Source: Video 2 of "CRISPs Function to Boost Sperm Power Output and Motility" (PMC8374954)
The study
The authors film sperm from wild-type mice and from mice lacking Crisp1, Crisp2, Crisp4, or both Crisp1 and Crisp4. They trace the tail centreline in each frame to ask what each protein does in tail movement.

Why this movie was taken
It is the wild-type control for the Crisp2 knockout colony (Crisp2+/+, C57BL/6N background). Sperm from the cauda epididymis were put in modified TYH medium with BSA, so that the head sticks to the glass slide while the tail is free, and filmed at 25°C within 10–15 min of collection. Dark-field microscopy, 20x objective, single panel; no fluorescent marker, brightness is scattered light. Recorded at 400 frames per second for 10 s, the first 1,000 frames being analysed; the file has 1000 frames, only about 495 distinct, so the exact time step is unsure. No clock or scale bar; a mouse sperm is about 110 µm long (mid-piece 24, principal piece 80, end piece about 6 µm).

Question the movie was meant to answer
How does the tail of a head-tethered wild-type sperm move, in shape, extent and rhythm, along its length and over time?

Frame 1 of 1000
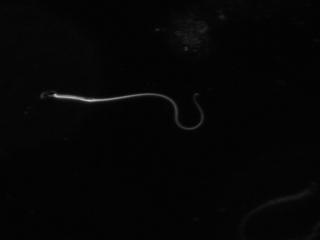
A single mouse sperm is held by its hooked head, leaving its tail free to show what its motor does. Inside the tail, dynein arms use ATP to slide neighbouring microtubule doublets of the 9+2 axoneme. Because the doublets are linked and anchored at the base, sliding becomes bending, and alternating dynein activity on opposite sides normally sends bends toward the tip. Mitochondria wrap the mid-piece; outer dense fibres stiffen it and taper along the principal piece, where a fibrous sheath carries glycolytic enzymes. CRISP2 is made in the testis and built into the acrosome and tail, and CRISP proteins can regulate ion channels, so this wild-type cell gives the baseline for judging its loss.

The tail is caught with bends of alternating direction. The thick mid-piece scatters most light and is nearly straight, with a slight angle where it thins, probably near the annulus. The proximal principal piece arches gently, whereas the distal tail folds into a tight U with a small reverse hook at the tip. This gradient fits a flagellum that becomes more flexible as its fibres taper. One frame cannot separate an active wave from a fixed shape, so rhythm and direction of travel remain to be tested.

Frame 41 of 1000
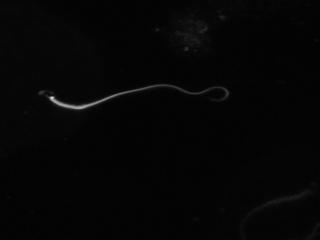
The flagellum is beating actively: bends form in the proximal principal piece and run toward the tip, so the first frame caught a travelling wave rather than a fixed shape. The distal U tightens, shrinks to a hook and runs off the end of the tail. The arch behind it moves outward and sharpens into the present hairpin, while a new, shallower arch and reverse bend follow along the principal piece. This fits dynein activity switching sides in sequence along the axoneme, with curvature rising distally as the outer dense fibres thin.

The mid-piece behaves differently. It starts nearly straight and curves progressively to one side, bending by about 30° by the end, while the neck swings through a similar angle about the held head. Dyneins on one side of the axoneme are probably gaining dominance there against stiff fibres and the mitochondrial sheath, making a slow basal bend beneath faster distal waves. A faint new shoulder in the proximal principal piece hints at the next wave, but whether the mid-piece will reverse is still unknown.

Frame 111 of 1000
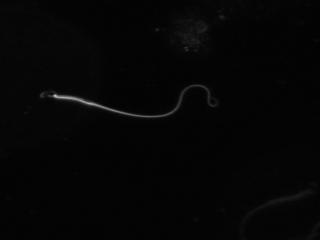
The flagellum releases its basal bend, answering the open question: the mid-piece can reverse. It holds its one-sided curve while further waves form in the principal piece and run to the tip. It then flattens late in the interval and curves slightly the opposite way, while the neck turns about the held head. The sequence is a long hold followed by a faster release, so the earlier steady bend was one phase of a slow cycle, not a permanent set.

The released bend does not simply vanish. The same-sided curvature spreads outward into a broad arch along the principal piece, behind a tightening opposite bend and a small loop at the tip. Dynein dominance has probably switched sides at the base, letting this curvature travel distally. Elastic recoil of the outer dense fibres could account for the straightening, but the slight overshoot favours some active opposing sliding. A longer record must show whether this slow switch repeats regularly.

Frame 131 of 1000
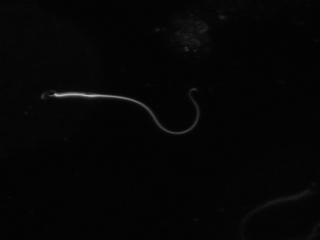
The flagellum turns the basal reversal into a new travelling bend. The slight opposite curve of the mid-piece spreads past the annulus and sharpens into a distinct shoulder in the proximal principal piece, while the mid-piece itself becomes nearly straight again. This strengthens the case for active opposing sliding at the base: elastic recoil alone should relax the tail, not build a stronger bend farther along it. Dyneins along successive stretches of the axoneme have probably switched sides, perhaps triggered by the local bending strain.

Ahead of this shoulder, the older broad arch moves outward and deepens into a U, and the opposite bend beyond it shrinks to a small hook as it runs off the tip. The mid-piece swings about the neck and the head rocks slightly, so the tether partly yields, probably to torque from the beating tail. The basal reversal and distal waves therefore belong to one coupled beat, but its regularity is still untested.

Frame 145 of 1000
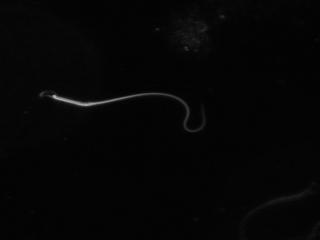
The flagellum switches its base back. A new bend forms at the junction of the mid-piece and principal piece, opposite to the shoulder just launched and on the same side as the original long-held bend. The reversed phase was therefore brief, about 30 file frames against roughly 100 for that hold, suggesting a lopsided basal cycle, though a full repeat is still needed to show rhythm.

The mid-piece stays almost straight and tilts by more than 20° about the neck, so curvature concentrates in a distinct angle near the annulus. There the mitochondrial sheath gives way to the fibrous sheath, and this change in stiffness probably focuses the bend. Dyneins near the junction are probably now sliding the opposing doublets. The angle opens slowly at first, grows fastest midway and then slows, reaching about 20°.

Farther out, the shoulder broadens and travels into the distal half, the U ahead of it narrows as it nears the tip, and the terminal hook runs off the end. Bends of alternating sign thus continue to leave the base.

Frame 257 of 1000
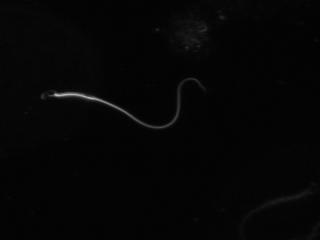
The flagellum completes a second hold-and-release at its base, the first repeat of the slow cycle. Early on, the bend at the annulus extends back into the mid-piece, so the sharp angle was a brief stage. The mid-piece then keeps that one-sided curve while short, shallow bends alternate along the principal piece and the tip keeps changing shape. Late in the interval it releases quickly and curves clearly the opposite way, while the neck and head turn with it.

As before, the released curvature moves outward, becoming a broad arch in the proximal principal piece and then a deep U farther out. Probably dyneins on one side dominate the base during the hold, letting smaller, faster waves run distally; their switch then launches a larger bend along much of the tail. The releases are about 130 file frames apart, suggesting a slow rhythm, but one repeat cannot establish regularity and the uncertain time step prevents a firm frequency.

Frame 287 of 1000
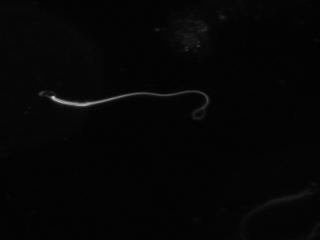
The flagellum switches its base back to the long-held side, repeating the earlier return in much the same order. The reversed mid-piece curve first spreads past the annulus and sharpens into a shoulder in the principal piece, leaving the mid-piece almost straight as the neck turns. A shallow opposite bend then starts at and just beyond the annulus while the mid-piece is still nearly straight, and the whole mid-piece is curved that way by the end. This second brief reversal strengthens the case for a lopsided basal cycle. Probably the opposing dyneins regain dominance first near the junction, where the tail becomes more flexible, and the stiffer mid-piece follows.

Farther out, the U narrows as its terminal hook runs off the tip, and the shoulder advances behind it. By the end the tip is curled into a small loop, with short, shallow bends alternating along the principal piece, as in the earlier hold. The final step is much larger than any before it and skips a stage that the earlier return took about ten or more file frames to cover, so it is a gap in the record, not a faster stroke; the mid-piece curve forms unseen within it.

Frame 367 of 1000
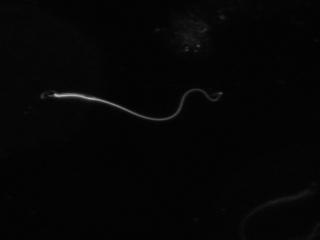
The flagellum completes a third hold-and-release at its base. During the hold, the mid-piece curve deepens, most strongly near the annulus, while the principal piece broadens into an arch and the distal tail keeps changing, its loop giving way to a hook and a reverse bend. So distal bending continues while the base stays one-sided; the near-stillness of the first 15 or so file frames comes from repeated frames, not a pause in the beat. The mid-piece then straightens quickly as its curvature passes the annulus, and ends slightly bent the opposite way. The released bend becomes a deep trough farther along the principal piece, ahead of which a tighter opposite arch and small hook lie near the tip.

This order again favours a switch in dynein dominance over simple recoil. The release follows the last by about 115 file frames, against about 130 before. The slow rhythm probably varies, although the skipped and repeated frames make this gap the less certain one, so the cycle recurs but its regularity is unproven.

During the hold, the tip briefly scatters brightly and the visible tail shortens, probably because the end tilts out of the focal plane; the beat may not be strictly flat.

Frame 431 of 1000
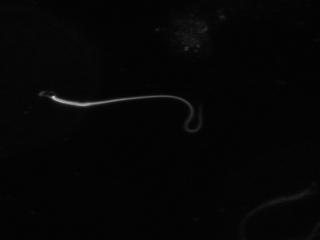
The flagellum now holds its base on the reversed side, keeping the mid-piece arch for most of the interval. This reversed phase lasts about 65 file frames, roughly twice the earlier ones, so it need not be brief. It still falls short of the roughly 80-frame hold before it, so the cycle stays lopsided, only less so.

Meanwhile the trough launched by the last release runs to the tip, and a new shallow trough appears in the principal piece, deepens and moves outward, although the mid-piece has not switched back. Faster waves can therefore start beyond the annulus while the base is held on either side, probably because local dyneins alternate there against thinner outer dense fibres.

The base then switches quickly. The mid-piece straightens, and afterward curves to the long-held side, with an angle near the annulus, as the neck and head turn. The new trough becomes a narrow U near the tip, while the arch behind it moves outward. Dynein dominance has probably crossed the axoneme again, starting another hold on the original side.

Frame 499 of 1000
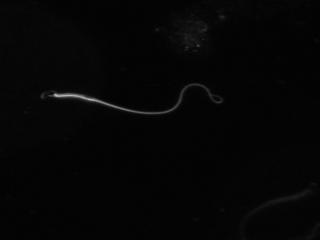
The flagellum completes another hold-and-release at its base, the fourth release so far. Through most of the interval the mid-piece keeps, and slightly deepens, its curve with the sharpest angle at the annulus. A shoulder in the principal piece moves outward, and then another appears nearer the annulus and follows it, so more than one wave starts beyond the annulus during a single basal hold. This strengthens the idea that local dyneins there alternate faster than those in the stiff mid-piece.

The base then switches quickly: curvature passes the annulus as the mid-piece straightens, becoming a broad trough in the principal piece, and the mid-piece arches the opposite way as the head turns. The last three gaps between releases, about 130, 115 and 135 file frames, suggest a recurring but variable slow rhythm. This hold, about 70 file frames, only slightly outlasts the reversed one before it, so how lopsided the cycle is varies from beat to beat.

The tip again scatters brightly, then seems to loop across itself, which a strictly flat beat could not do.

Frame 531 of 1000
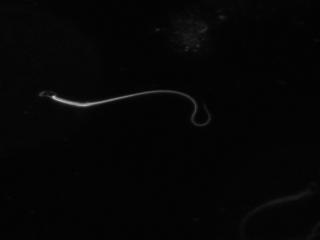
The flagellum returns its base to the long-held side after a brief reversal, about 30 file frames against roughly 65 for the prolonged one before frame 431. The duration of the reversed phase therefore varies, and this one is again much shorter than the hold before it, as a lopsided cycle predicts.

The order of the return is familiar. The mid-piece arch flattens as its curvature passes the annulus into a principal-piece shoulder, a shallow opposite angle then appears at the annulus and steadily deepens, and finally the whole mid-piece curves that way while the neck and head turn. Opposing dyneins probably gain dominance first near the junction, with the stiffer mid-piece following.

The shoulder becomes a broad arch in the mid principal piece, and the trough ahead of it narrows into an almost closed U as the older distal arch runs off the tip. No extra wave starts beyond the annulus this time. Base and tail thus appear to share one wave when the base switches promptly, whereas additional waves appeared during long holds.

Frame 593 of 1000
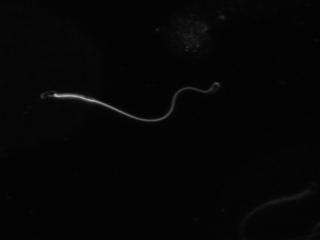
The flagellum completes a fifth hold-and-release at its base, the shortest interval yet: about 90 file frames after the fourth, against roughly 115–135 before. The tail moves by even steps throughout this interval, so the shorter cycle is probably real and the slow rhythm looks still more variable.

During the hold, the mid-piece deepens its curve, with the strongest angle at the annulus. A faint shoulder in the principal piece grows into a small arch and trough, then sharpens as it moves outward. This supports earlier evidence that dyneins beyond the annulus can start a wave while the base stays one-sided.

The base then switches quickly. The mid-piece straightens as its curvature spreads past the annulus, then arches the opposite way as the neck turns, while the released bend deepens into a broad trough. Active opposing sliding probably drives this reversal. The older distal arch lingers as a terminal hook through most of the hold and release, then shrinks to a bright loop, perhaps tilted out of plane.

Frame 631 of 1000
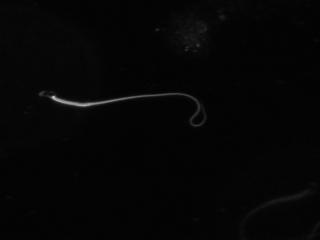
The flagellum again returns its base to the long-held side after a short reversal, as it did before frame 531. Reversed curvature passes the annulus and gathers into a principal-piece shoulder. The shoulder travels outward and sharpens, leaving the mid-piece only faintly arched and the proximal principal piece almost straight behind it. A very shallow opposite bend then appears just beyond the annulus, before the mid-piece itself quickly flattens and curves that way, with an angle at the annulus, as the neck and head turn. Dyneins near the junction have probably switched first again, with the stiffer mid-piece following.

The trough ahead of the shoulder narrows to a U and then an almost closed loop, while the older distal arch runs off the tip. The thinner distal fibres probably allow this tight folding. No extra wave starts beyond the annulus, supporting the idea that base and tail share one wave when the base switches promptly. The prolonged reversed hold before frame 431 remains the exception.

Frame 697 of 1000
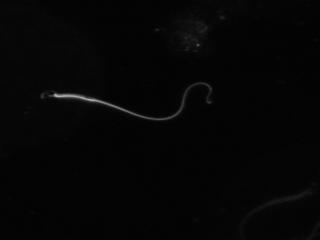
The flagellum completes a sixth hold-and-release at its base, about 100 file frames after the fifth. The last five gaps now span roughly 90–140 file frames, so the slow switch recurs reliably but without proven regularity.

During the hold, the mid-piece curve deepens, most strongly near the annulus, while the older U shrinks to a hook at the tip. A broad arch first spreads along the principal piece; then a sharper shoulder appears nearer the annulus and travels outward, before the base has switched. Local dyneins beyond the annulus have probably started this extra wave, as in earlier long holds.

The release is quick. The mid-piece straightens as its curvature passes the annulus, then arches the opposite way as the neck and head turn, while the released bend deepens into a broad trough behind the narrowing distal arch. This again suggests active opposing sliding. The tip scatters brightly, then closes into a loop and reopens as a hook, consistent with some out-of-plane movement.

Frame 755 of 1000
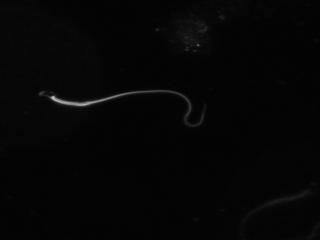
The flagellum holds its reversed base somewhat longer this time and fits an extra wave into that hold, so the prolonged reversed hold before frame 431 is no longer a lone exception. While the mid-piece keeps its shallow arch, a small trough and arch appear together in the mid principal piece, on the near side of the older trough. They deepen and travel outward as that older trough curls off the tip. The pair arises well beyond the annulus, with no base switch, which strengthens the idea that local dyneins there can alternate on their own, probably helped by thinner outer dense fibres.

The base then returns quickly to the long-held side. The mid-piece flattens with a slight opposite angle at the annulus, then curves fully and deepens as the neck and head turn. Its released curvature becomes a broad arch along the principal piece, pushing the extra trough into a narrow U near the tip. Extra waves thus again accompany a longer hold, on either side.

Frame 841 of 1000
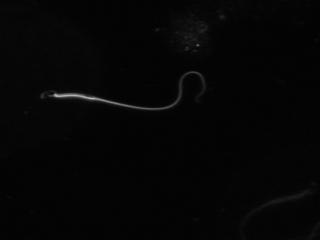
The flagellum completes a seventh hold-and-release at its base, about 145 file frames after the sixth, the longest gap so far. During the hold, the mid-piece curve deepens toward the annulus while the broad arch runs to the tip. A shoulder and shallow trough appear together in the mid principal piece and travel outward, and a second arch follows nearer the annulus, so extra waves again start with no base switch. This gap contains extra waves during both its reversed and long-held phases. Probably the more flexible distal dyneins keep alternating while the base delays its switch.

The release is quick but not simply base-to-tip. A sharp trough lies well beyond the annulus, behind the second arch, while the mid-piece is still curved to the old side. Only then does the mid-piece arch the opposite way as the neck and head turn, and the trough broadens behind a tightening distal arch. That trough may have begun locally and merged with curvature released from the base, so distal bending could help trigger the switch.

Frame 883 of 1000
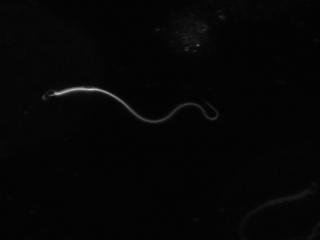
The flagellum holds its base on the reversed side through the whole interval, the third prolonged reversed hold after those before frames 431 and 755. The mid-piece arch does not merely persist but deepens slightly as the neck and head turn, which suggests continued one-sided dynein sliding rather than a passive lag.

The released trough runs to the tip, narrowing into an almost closed loop, with a shoulder following it along the principal piece. Behind that shoulder the proximal principal piece first straightens, then a shallow opposite trough forms there, deepens and moves outward. In prompt returns, an opposite bend near the annulus was followed by the mid-piece; here it arises somewhat farther out and the mid-piece does not follow. Opposing dyneins have probably switched only beyond the annulus, leaving the stiff base on its own side. So a distal bend does not by itself flip the base, weakening my suggestion that it triggers the switch.

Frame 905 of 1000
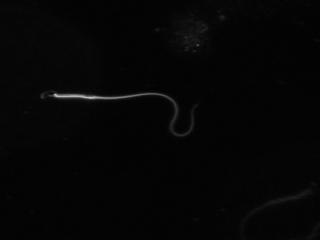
The flagellum ends its third prolonged reversed hold and begins returning its base to the long-held side. The mid-piece keeps its arch at first, then flattens quickly as that curvature passes the annulus and gathers into a steep arch well along the principal piece. A shallow opposite bend appears at and just beyond the annulus, while the mid-piece is almost straight and the neck turns; the full mid-piece curve has not yet formed. Opposing dyneins have probably switched near the junction first, as in the prompt returns.

The trough that arose during the hold meanwhile deepens into a narrow U in the distal tail, and the older loop opens and runs off the tip. The new bend at the annulus has the same sign as this U but is separated from it by the arch. The earlier trough was therefore an extra wave rather than the base's own return, supporting local dynein switching beyond the annulus.

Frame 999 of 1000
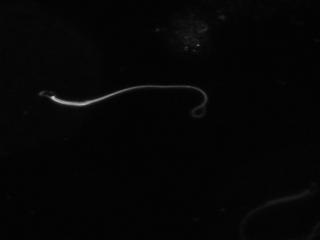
The flagellum starts the return expected at frame 905 but does not complete it: the mid-piece curves only a third to a half of the way to the long-held side, and the neck swings about halfway, before both turn back and the mid-piece arches again to its reversed side. The bend at the annulus instead becomes a deep trough that travels to the tip, so an opposite bend there does not guarantee that the base follows fully. A further small trough appears in the principal piece while the mid-piece arch deepens. Dyneins beyond the annulus probably alternate repeatedly while one side regains control of the base, so this looks like an aborted switch rather than a missed one.

The base then returns. The mid-piece flattens as its arch moves outward, curves to the long-held side and deepens near the annulus as the neck and head turn. The released arch broadens and the trough ahead closes into a tip loop.

This wild-type tail thus combines tipward waves, strongest distally, with a stiff base that switches sides recurrently but irregularly, a baseline for the Crisp2 knockout.

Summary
This head-held wild-type sperm beats throughout the record. Dynein-driven sliding of axonemal doublets, known from other work, most likely produces the bends, which run toward the tip at about 1.1 µm per file frame and tighten as the outer dense fibres taper. Over frames 1–41 the mid-piece bends from nearly straight into a one-sided curve while waves run distally. By frame 111 it releases that curve and reverses, and the released curvature travels outward. It returns to its original side by frame 145. Further releases follow near frames 257, 367, 499, 593, 697 and 841, about 90–145 file frames apart. The reversed phase is brief (30–36 file frames) before frames 145, 287, 531 and 631, but longer (50–70) before 431, 755 and 905; holds on the other side last about 60–105, so the basal cycle is lopsided. After 905 the base returns only partway and turns back, completing the return by 999. During long holds on either side, extra waves start beyond the annulus. Dyneins there probably alternate while the stiffer base, braced by thick fibres and the mitochondrial sheath, delays its switch.

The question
The movie answers most of this for one cell. Curvature is modest in the mid-piece, often concentrated at the annulus, broad in the proximal principal piece, and greatest distally, where U-bends and loops form (frames 1, 257, 499, 755, 999). Scaled to a 110 µm tail, side-to-side extent grows from about 10 µm near the annulus to 20 µm at mid-tail and nearly 30 µm distally. The base switches side on average every 120 file frames per full cycle, while about three troughs pass the distal tail in that time. Real frequency is not settled: this cycle is about 3.3 Hz if each file frame is one of the 400 per second, or 6.6 Hz if recorded frames were written twice. The second fits the mean of about 7 Hz reported for other head-tethered wild-type mouse sperm (PMC8159377). Timing is even except for a skip and repeated frames at 285–301. One cell cannot define wild-type variation.

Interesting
First, waves appear beyond the annulus without a basal switch (before frames 431, 499, 755 and 883). Also, each release passes from the distal mid-piece to the proximal principal piece about 8–10 file frames later, whereas in each return the proximal principal piece changes first, by about 4–14 file frames. This could mean semi-independent distal dynein switching; a passive counterbend, caused by sliding transmitted from the base, is an alternative. The order is well supported, the cause uncertain. Curvature maps from many cells, and holding the mid-piece with a micropipette, would test it.

Second, the mid-piece curves at least twice as strongly, with a sharper annulus angle, on the long-held side (frames 755, 999) as on the reversed side (257, 499). This could reflect unequal dynein activity, calcium regulation or a bias from the tether. A time-averaged mid-piece curve to one side is also reported for most tethered wild-type and Crisp2-knockout mouse sperm (PMC8159377), so it is probably not peculiar to this cell. Measuring many cells relative to the head hook, with calcium buffered or raised, could separate these.

Third, the distal tail closes into loops that seem to cross themselves (frames 499, 999), and the tip sometimes brightens. This suggests a non-planar beat, with moderate confidence; fast three-dimensional imaging, near and away from glass, would test it.

